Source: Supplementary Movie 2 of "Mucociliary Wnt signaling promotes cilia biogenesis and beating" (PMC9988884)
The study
The authors use the skin of Xenopus tropicalis (frog) embryos, which carries multiciliated cells, to ask whether Wnt signalling has a role in motile cilia. They knock down pathway components with injected antisense morpholinos (Mo) and examine the cilia and their movement.

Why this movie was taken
It is one of a set of high-speed recordings of multiciliated cells, one per morpholino (control, ccny/l1, lrp6, β-catenin). This one, labelled "ccny/l1 Mo", is from an embryo injected with morpholinos against both ccny and ccnyl1, two related cyclins that act on the Wnt co-receptor Lrp6. Single panel, live embryo, transmitted light (the methods describe differential interference contrast, 20x water objective); no fluorescent marker. Recorded at 993 frames per second; 993 frames cover one second, played in slow motion at 60 frames per second. About half the frames in the file are distinct. No clock or scale bar; the methods give 0.43 µm per pixel, but it is unsure that this holds for this file. The exact stage is not stated for this movie (about stage 28).

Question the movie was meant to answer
What do the cilia of multiciliated cells look like, and how do they move, when ccny and ccnyl1 are knocked down?

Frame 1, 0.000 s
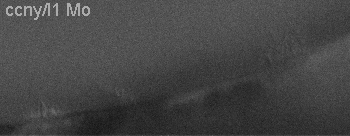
The embryo's epidermis is seen edge-on, with multiciliated cells set among the other skin cells and their cilia projecting into the surrounding water. In normal frog skin each such cell carries roughly a hundred or more motile cilia, each a 9+2 microtubule axoneme rooted in a basal body. Dynein arms slide the doublets to bend the axoneme into a fast effective stroke and a curled recovery stroke, many times per second. With basal bodies aligned and neighbouring cilia coupled through the water, this drives fluid along the skin. Ccny recruits CDK14 to the membrane to phosphorylate, and so sensitise, Lrp6, and losing Ccny and Ccnyl1 together lowers this phosphorylation in mouse cells [PMC4874687]; losing both should weaken Wnt signalling here. The experiment asks whether cilia then still form and beat properly.

At this instant, cilia are present despite the knockdown. At one end of the visible skin edge, a cell bears a sparse tuft of short, upright, separate shafts; further along, another shows a short pair with a faint, longer shaft lying low toward that first tuft, and a hazier patch of fine projections near the far end is probably a third tuft. In the matching control movie each tuft is a dense, arched sheet, so these tufts look sparse and splayed, although cilia out of focus or low in contrast could be missed. One frame cannot show whether they beat.

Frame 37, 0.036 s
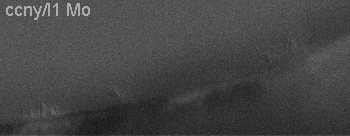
The knocked-down cells still have working axonemal motors, but they are not moving alike. The hazy patch at the far end is confirmed as a ciliated tuft: its shafts change lean and curvature within a few milliseconds. One extends as a long, slanted shaft about halfway through the interval, tilts further toward the middle cell, then fades as others in the tuft change posture. Such rapid bending, far too fast for growth, fits dynein-driven doublet sliding rather than passive drift.

The middle cell's short pair is probably the base of longer, fainter axonemes. One of these lies low toward the first tuft for about 30 ms and then begins to rise; another, on the far-tuft side, becomes visible near 0.025 s and swings toward upright. In the first tuft the shafts stay short and upright, with no movement that stands out from camera noise. Beating along the line of sight should still change their length or brightness, so these cilia look idle.

In the matching control movie, each tuft repeats its wave every 52 to 62 ms. These 36 ms are therefore only about two thirds of a beat, and frequency and coordination remain open.

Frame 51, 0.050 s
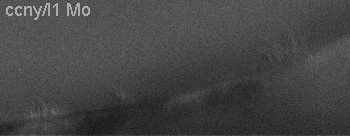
The far tuft keeps bending while the first tuft stays still, so the difference between these knocked-down cells persists. In the far tuft the near-side shafts stay bowed out low toward the middle cell, while shafts deeper in the tuft stand long and steep, and by the end it forms a broader fan. Their tips are too faint to follow individually, so I cannot tell effective stroke from recovery stroke.

The middle cell's main cilium, which had lain low toward the first tuft, rises through about 30 degrees without going past upright. This is probably an active bend, since a cilium is too small for inertia to carry it, though neighbours' flow could also push it. A second, fainter shaft that had been tilted toward the far tuft appears to pass upright and lean toward the first tuft, so not every cilium of this cell is confined to one side.

The first tuft's shafts show no measurable sway. Fourteen milliseconds is only about a quarter of a control beat, so this interval alone does not rule out a pause.

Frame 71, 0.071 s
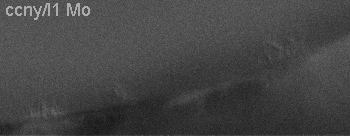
The far tuft's axonemes go on bending actively, and its cilia look out of step with one another. Around the middle of the interval its shafts stand at different angles, some seeming to cross. By the end one is bowed over toward the middle cell, and the near-side shaft beside it has taken up a steady slant. In a well-coupled tuft, neighbours would be expected to hold similar postures or differ by a small, orderly lag, as in the travelling wave of the control movie, so this hints at poor phasing. Cilia at different depths do overlap in this side view.

The middle cell's main cilium reaches its steepest posture by about 0.055 s, still tilted slightly toward the first tuft, and then stops there. The fainter second shaft stands just past upright on the same side. Arresting near the top of a swing is unlike continuous beating, in which a cilium keeps moving through this position.

The first tuft remains motionless. Some 70 ms have now passed, a little more than one control beat, so a pause between ordinary strokes is becoming less likely than cilia that are not beating at all.

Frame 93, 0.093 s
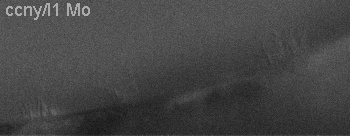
The far tuft keeps bending without its cilia moving as one sheet. From about 0.075 s the shaft on its near side leans toward the middle cell and holds that lean, while neighbours become hooked, arched or steeper within a few milliseconds. Dynein is therefore bending some axonemes while another is nearly held, which fits the earlier hint of poor phasing, although a slow recovery phase or overlapping depths could look similar.

The middle cell's cilia separate in behaviour too. Its main cilium stays steep, still tilted toward the first tuft, as it has since about 0.055 s. From about 0.081 s a faint second shaft appears on the opposite side of the cell's tuft, and by the end it stands tilted toward the far tuft. If it is the shaft that stood past upright earlier, it has swung back across. One cilium is therefore held while another of the same cell moves.

The first tuft still does not move, now for over 90 ms, about one and a half control beats.

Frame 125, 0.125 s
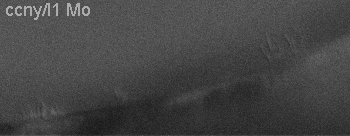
The far tuft contains one axoneme that is nearly held while its neighbours keep bending. The shaft on its near side has kept almost the same lean toward the middle cell since about 0.075 s. That is some 50 ms, close to a whole control beat, so a slow recovery phase becomes a weaker explanation and a stall more likely. Behind it, a second shaft stands long and nearly parallel around 0.109 to 0.115 s, then curls at its tip by 0.123 s, so the alignment is brief.

The middle cell's main cilium ends its own hold of about 50 ms: around 0.110 s it leaves the steep posture and drops low toward the first tuft within 15 to 20 ms. The fainter second shaft, tilted toward the far tuft until about 0.105 s, swings the same way and passes upright. The two move together, so these cilia may be briefly coupled, or may answer the same flow. The quick drop after a long hold suggests a stroke that starts late rather than one that runs slowly.

The first tuft again shows no movement.

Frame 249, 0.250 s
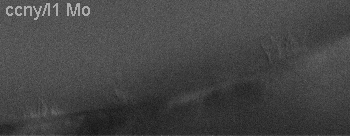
Over about 125 ms, roughly two control beats, the far tuft is dominated by stalled axonemes. The near-side cilium keeps its lean toward the middle cell throughout, apart from a brief jostle near 0.13 s when a neighbour swings against it. From about 0.137 s that neighbour also stands nearly still, long and roughly parallel to it, only its tip curling at times. The alignment here is therefore two cilia arrested side by side, not two beating in phase. A shaft deeper in the same tuft keeps swinging over a small arc, reaching its near-side limit at about 0.145, 0.187 and 0.230 s. That spacing of some 40 ms is not slower than the control's 52 to 62 ms, so at least one axoneme can still cycle quickly.

The middle cell's main cilium rises from its low posture between 0.165 and 0.205 s, then drops within about 20 ms and stays low. Its fainter second shaft stays tilted toward the far tuft from about 0.155 to 0.205 s, then swings past upright toward the first tuft. Both cilia thus alternate holds with quick swings. The first tuft remains motionless.

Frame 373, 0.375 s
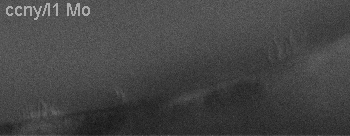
The near-side cilium of the far tuft now leaves the lean it has held for a little over 200 ms, several control beats, so its axoneme is stalled but not permanently locked. It keeps its slant until about 0.29 s, then bends low toward the middle cell by 0.30 to 0.31 s. By 0.33 s only a short basal stretch is distinct, beside a long neighbour, and by 0.375 s that edge holds a faint, nearly upright, curved shaft. Around 0.29 s a shaft behind it also swings, but away from the middle cell, so the two may be released together without moving as a sheet. Dynein probably drives these cilia irregularly, with long holds broken by larger bends.

The middle cell's main cilium lies low toward the first tuft until about 0.335 s, a hold of nearly 100 ms, then rises to a steep tilt by the end. Over the same time its faint second shaft crosses upright repeatedly, from the far-tuft side at 0.27 s to the other side at 0.325 s and back by 0.34 s. The two cilia of one cell are therefore not in phase. The first tuft stays still.

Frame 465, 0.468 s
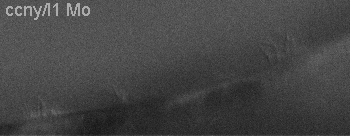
The far tuft's near-side cilium, or one in its place, returns to its familiar lean toward the middle cell between about 0.39 and 0.415 s. It tilts furthest near 0.435 s and draws back by about 0.455 s. That is one swing of roughly 50 ms, close to a control beat, so after a long stall this part of the tuft is cycling again, still without crossing away from the middle cell.

Its neighbours line up roughly parallel around 0.42 s, but by 0.436 s one arches over beside the straighter edge shaft, and the tuft ends at mixed angles. Their axonemes are clearly active, yet any alignment is short-lived; overlapping depths could still exaggerate the disorder.

The middle cell's main cilium stays steep until about 0.40 s, drops quickly toward the first tuft, lies lowest near 0.445 s and then starts to rise. The rise that began near 0.34 s is thus followed by another only about 100 ms later, slower than a control beat. Its fainter second shaft is no longer clear enough to follow. The first tuft still shows no movement, so the difference between cells has now lasted nearly half a second.

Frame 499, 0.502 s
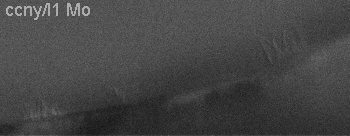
The far tuft's axonemes go through another round of bending without moving as a sheet. The near-side cilium looks short and steep around 0.475 to 0.490 s, and toward the end shafts at that edge begin to lengthen and tilt out toward the middle cell again. Followed every 2 ms, no stroke carries it across to the other side, although shafts could still be swapping places. Behind it a neighbour bows at 0.479 s and then stands steeper, while a shaft deeper in the tuft swings toward the middle cell and back. By the end the shafts form a broader fan, some slanted and others arched. Dynein is clearly bending these cilia, but at different phases, with overlapping depths still a caveat.

The middle cell's main cilium completes its rise and is held steep, its distal part arching toward the first tuft near 0.479 s. From about 0.493 s it swings down toward the first tuft within some 10 ms. The rise took some 30 to 40 ms, so the two directions of its swing differ in speed, as recovery and effective strokes normally do. The first tuft remains still.

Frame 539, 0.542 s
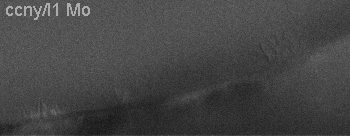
The far tuft's near-side cilium swings out and is then held again. It moves from a short, steep posture to its favoured lean within about 10 ms, by 0.515 s, and keeps that lean to the end of the interval while neighbours arch across it and reopen within a few milliseconds. A fast bend followed by a hold matches its earlier behaviour. It suggests that the motors can still bend this axoneme quickly but that the switch into the next stroke is delayed. Some branching low at that edge is probably another cilium lying toward the middle cell, and it makes the held shaft look hooked for a moment. The tuft makes no shared sweep.

The middle cell is quieter. Its short basal pair barely changes, and only faint, low projections toward the first tuft shift around it, so its main cilium seems to be resting low or out of focus after its last drop. Forty milliseconds is about two thirds of a control beat, so this pause is not yet remarkable. The first tuft shows no movement.

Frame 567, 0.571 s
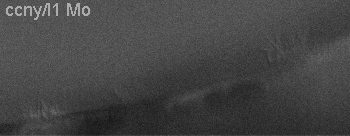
The far tuft's axonemes pass through a quick change of shape after a hold, again one cilium at a time rather than as a sheet. The near-side cilium keeps its favoured lean until about 0.562 s, making a hold of nearly 50 ms. Its tip hooks, and within about 6 ms only a short base is left there, beneath shafts fanned low toward the middle cell. A hold ended by a much faster bend fits irregular dynein-driven bending, although one of the fanned shafts could be the original cilium and the short base another. Deeper in the tuft, a neighbour starts to swing the opposite way, away from the middle cell, at about the same moment. Stalled cilia may therefore be released together by one neighbour's stroke, but they do not move in the same direction, and overlapping depths remain a caveat.

The middle cell's cilia barely change: the basal pair stays put and only faint, low shafts toward the first tuft shift. With no clear rise since about 0.44 s, its main cilium has now skipped roughly one control beat. The first tuft remains still, so the difference between cells persists.

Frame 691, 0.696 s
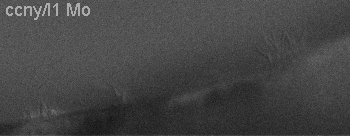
The far tuft's near-side edge is now cycling through postures rather than holding one. Shafts lean low toward the middle cell near 0.615 s, only a short basal stretch is left at 0.633 s, a straighter, steeper shaft stands out from about 0.645 to 0.670 s, and the edge is short again before it ends leaning low. The two low leans lie about 80 ms apart, longer than a control beat, and the long holds seen earlier show that this pace is not steady. The short form resembles the one at 0.334 s, so it is probably a recurring phase in which the distal axoneme curls or leaves the focal plane. Early in the interval a deeper neighbour completes a broad swing away from the middle cell, to its limit near 0.595 s, and back. Several shafts then lie roughly parallel late in the interval, without a visible shared sweep.

The middle cell's main cilium rests low toward the first tuft until about 0.65 s and then rises to a steep tilt by the end. Its previous rise began near 0.44 s, so more than 200 ms passed between strokes, nearly four control beats. The first tuft stays still.

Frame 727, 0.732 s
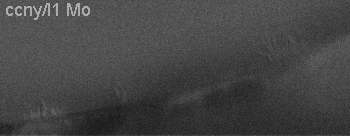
The far tuft's near-side edge goes through what may be a single slow-then-fast bending cycle, still without crossing away from the middle cell. It starts leaning low, and until about 0.714 s only its basal stretch is distinct, with faint shafts lying low beyond it. It reappears as a straighter, steeper shaft at 0.715 to 0.726 s, then is reduced to a short basal piece again within about 6 ms. The same low, short and steep postures have appeared before, so this supports repeated dynein-driven bending rather than a permanent stall. Because faint low shafts remain visible beside the steep one, at least two cilia share that edge, and one pass does not give a frequency.

Two shafts run roughly parallel at 0.720 s, but by 0.732 s neighbours are bowed at mixed angles, so alignment again lasts only milliseconds.

The middle cell's main cilium finishes its rise and is then held steep to the end, tilted slightly toward the first tuft, for about 35 ms. This is the same arrest near the top of the swing that it showed soon after the recording began. The first tuft remains still.

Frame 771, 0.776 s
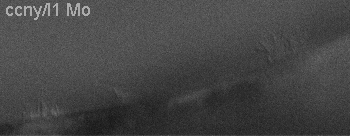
The far tuft's near-side edge seems to go through another bend, which supports repeated dynein-driven movement rather than a permanent stall. From the short basal piece, a slanted shaft extends by 0.739 s, stands long and clear at 0.743 to 0.760 s, then shortens and is lost among jumbled shafts by 0.769 s. By 0.776 s that edge holds shafts fanned low toward the middle cell above a short, steeper base. The long, steep posture was last seen about 27 ms earlier, only about half a control beat. Two cilia sharing the edge would explain so short a spacing better than one beating unusually fast. Neighbours run roughly parallel around 0.747 s, then spread within about 20 ms, so alignment remains brief.

The middle cell's main cilium ends its hold at about 0.735 s. It extends as a straight, slender shaft near 0.742 s and drops low toward the first tuft within some 15 ms, and at the end it is still extended low. A quick stroke after a long hold again suggests a delayed start, not weak bending. The first tuft does not move.

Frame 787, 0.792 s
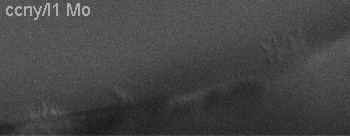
The far tuft's near-side shaft uncurls over about 10 ms, an active bend that can be followed at this fine sampling. At 0.777 to 0.781 s it is arched over at its tip; by 0.785 s the arch has opened, and it ends as a clear, straight shaft leaning toward the middle cell. The change is gradual from one moment to the next, so a single cilium straightening explains it better than several taking turns. Neighbours behind it stand steeply and change little, and there is no shared sweep.

The middle cell's main cilium reverses. It is extended low toward the first tuft at the start, and from about 0.785 s it begins to rise. Its last rise began about 120 ms earlier, roughly twice a control beat, so this cilium repeats its swing but at a slowed and uneven pace. Throughout, this shaft stays on the first-tuft side of upright. The first tuft remains motionless.

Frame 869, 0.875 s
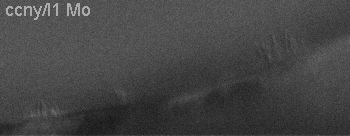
The far tuft's axonemes keep bending through about one and a half control beats without settling into a shared stroke. The clear, leaning shaft at its near-side edge arches low and is reduced to a short basal piece by about 0.81 s. Faint shafts then lie low toward the middle cell, and a straighter leaning shaft is back at 0.860 s and is still there at the end, while neighbours behind it stand long and steep, roughly side by side. The familiar postures recur, but with at least two cilia sharing that edge they give no beat period.

The middle cell makes its clearest stroke. Its main cilium rises to a steep tilt by about 0.81 s, pauses only briefly, and by 0.83 s has dropped low toward the first tuft, its distal part bending over first. As it drops, a second shaft becomes visible on the opposite side, leaning toward the far tuft at about 0.835 s and standing more upright by 0.850 s. This cell's cilia therefore reach both sides of upright, although each covers a limited arc. The first tuft shows no movement, so the contrast between cells has now lasted most of the second.

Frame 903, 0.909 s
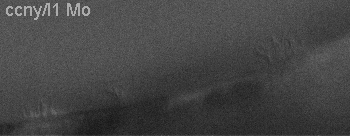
The far tuft's near-side axonemes run through an ordered series of bends, which fits dynein-driven beating better than random changes of posture. A long slanted shaft is clearest at 0.882 to 0.888 s, fades with much the same lean, and is down to a short basal piece by about 0.900 s. By 0.909 s faint shafts arch low toward the middle cell above that base. The same order appeared between 0.732 and 0.776 s, so the sequence of a stroke seems preserved. The long posture comes back some 130 ms later, however, more than two control beats, so what is disturbed may be its timing. Successive cilia beating in sequence could still produce it. Shafts behind stay at mixed angles, without a shared sweep.

The middle cell's second shaft, which had leaned toward the far tuft, stands upright at about 0.88 s and by the end tilts slightly toward the first tuft. It has taken some 60 ms to cross, as long as a whole control beat. The main cilium remains low toward the first tuft and begins to rise only near the end. The first tuft is still.

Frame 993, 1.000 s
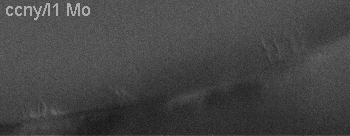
The far tuft's cilia are still actively bending as the recording ends, and neighbouring axonemes come into a similar posture. The low arch at the near-side edge persists to about 0.93 s; then only a short base shows beside a longer neighbour until about 0.970 s. A leaning edge shaft returns, and by 1.000 s two long shafts lean together toward the middle cell. Such alignment has recurred, but for long stretches it came from neighbours held in the same posture, so it is weak evidence for coupled beating.

The middle cell's main cilium rises by about 0.935 s, reaches toward the first tuft at 0.941 to 0.947 s, and drops low by about 0.955 s. Its second shaft completes its crossing and ends steep, tilted toward the first tuft. The first tuft still shows no sweep.

Over the second, then, cilia persist in these knocked-down cells and their motors can bend them, but the rhythm is lost: swings are separated by holds of tens to hundreds of milliseconds, and one tuft does not move at all. The control tufts in the matching movie instead repeat a travelling wave every 52 to 62 ms. Whether losing Ccny and Ccnyl1 causes this needs more embryos and rescue.

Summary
Multiciliated skin cells beat their cilia when dynein slides the doublets of each axoneme, and neighbouring cilia normally coordinate to drive fluid along the skin. In this ccny/ccnyl1 knockdown embryo, ciliated tufts are present throughout, but they move differently and none beats regularly. In the far tuft, fast bends alternate with long stalls: the near-side cilium holds one lean toward the middle cell from about 0.075 to 0.29 s, several control beats, then swings and holds again, for example from 0.515 to 0.562 s. A neighbour is arrested beside it from about 0.137 to 0.24 s while a deeper shaft keeps swinging. The middle cell's main cilium rises slowly, is often held steep, and drops toward the first tuft within 10 to 20 ms. Clear rises begin about 0.1 to 0.2 s apart. A fainter second shaft crosses upright in both directions, for example between 0.205 and 0.34 s. The first tuft stays short, upright and motionless for the whole second.

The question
Cilia still form after the double knockdown (0.000 s), and two of three tufts have working motors. Compared with the matching control movie, the tufts are sparse and splayed rather than dense, arched sheets. Motion is also abnormal: control tufts repeat a travelling wave every 52 to 62 ms (16 to 19 per second), whereas no tuft here shows a repeating period, a shared wave or a collective stroke. In the first tuft, a regular sway of a third of a pixel (about 0.1 µm if the stated scale holds) at the control's beat rate would have been detected, and beating along the line of sight should have changed its brightness. This fits impaired beating when Ccny and Ccnyl1 are reduced. It is one embryo with three tufts, low contrast can hide cilia, and exact number and length cannot be read. The cause needs more embryos and rescue.

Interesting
First, the motile cilia bend quickly but start their strokes late. A hold of some 200 ms followed by a swing lasting tens of milliseconds suggests failed switching between opposing sets of dyneins, or faulty control of them by radial spokes and the central pair, rather than weak motors. I am confident of the holds and unsure of the mechanism. Tracing labelled single cilia, electron microscopy of the axoneme, and reactivating permeabilised cilia with ATP would test it.

Second, one tuft is motionless while others in the same embryo move. Morpholino dose, cell maturity or damage could each explain this. I am confident of the stillness but not of its cause. A co-injected lineage tracer and top-view imaging of many cells would separate these.

Third, the movies labelled lrp6 and β-catenin morpholino differ from this one. The β-catenin tufts keep dense waves repeating every 46 to 56 ms. The lrp6 movie shows sparse, separate shafts with local repeats of about 30 to 34 ms. Wnt/β-catenin signalling is needed for foxj1 expression and ciliation in Xenopus epidermis [PMC4510371], so lost ciliary gene expression is one route to poor cilia. The regular β-catenin beat hints that Ccny and Ccnyl1 act on motility partly by another route, and mouse sperm lacking Ccnyl1 swim poorly [PMC4549061]. My confidence is low: each condition is one embryo, and knockdown strength is unknown. Stabilised β-catenin against phosphomimetic Lrp6 in rescue tests would separate the routes.

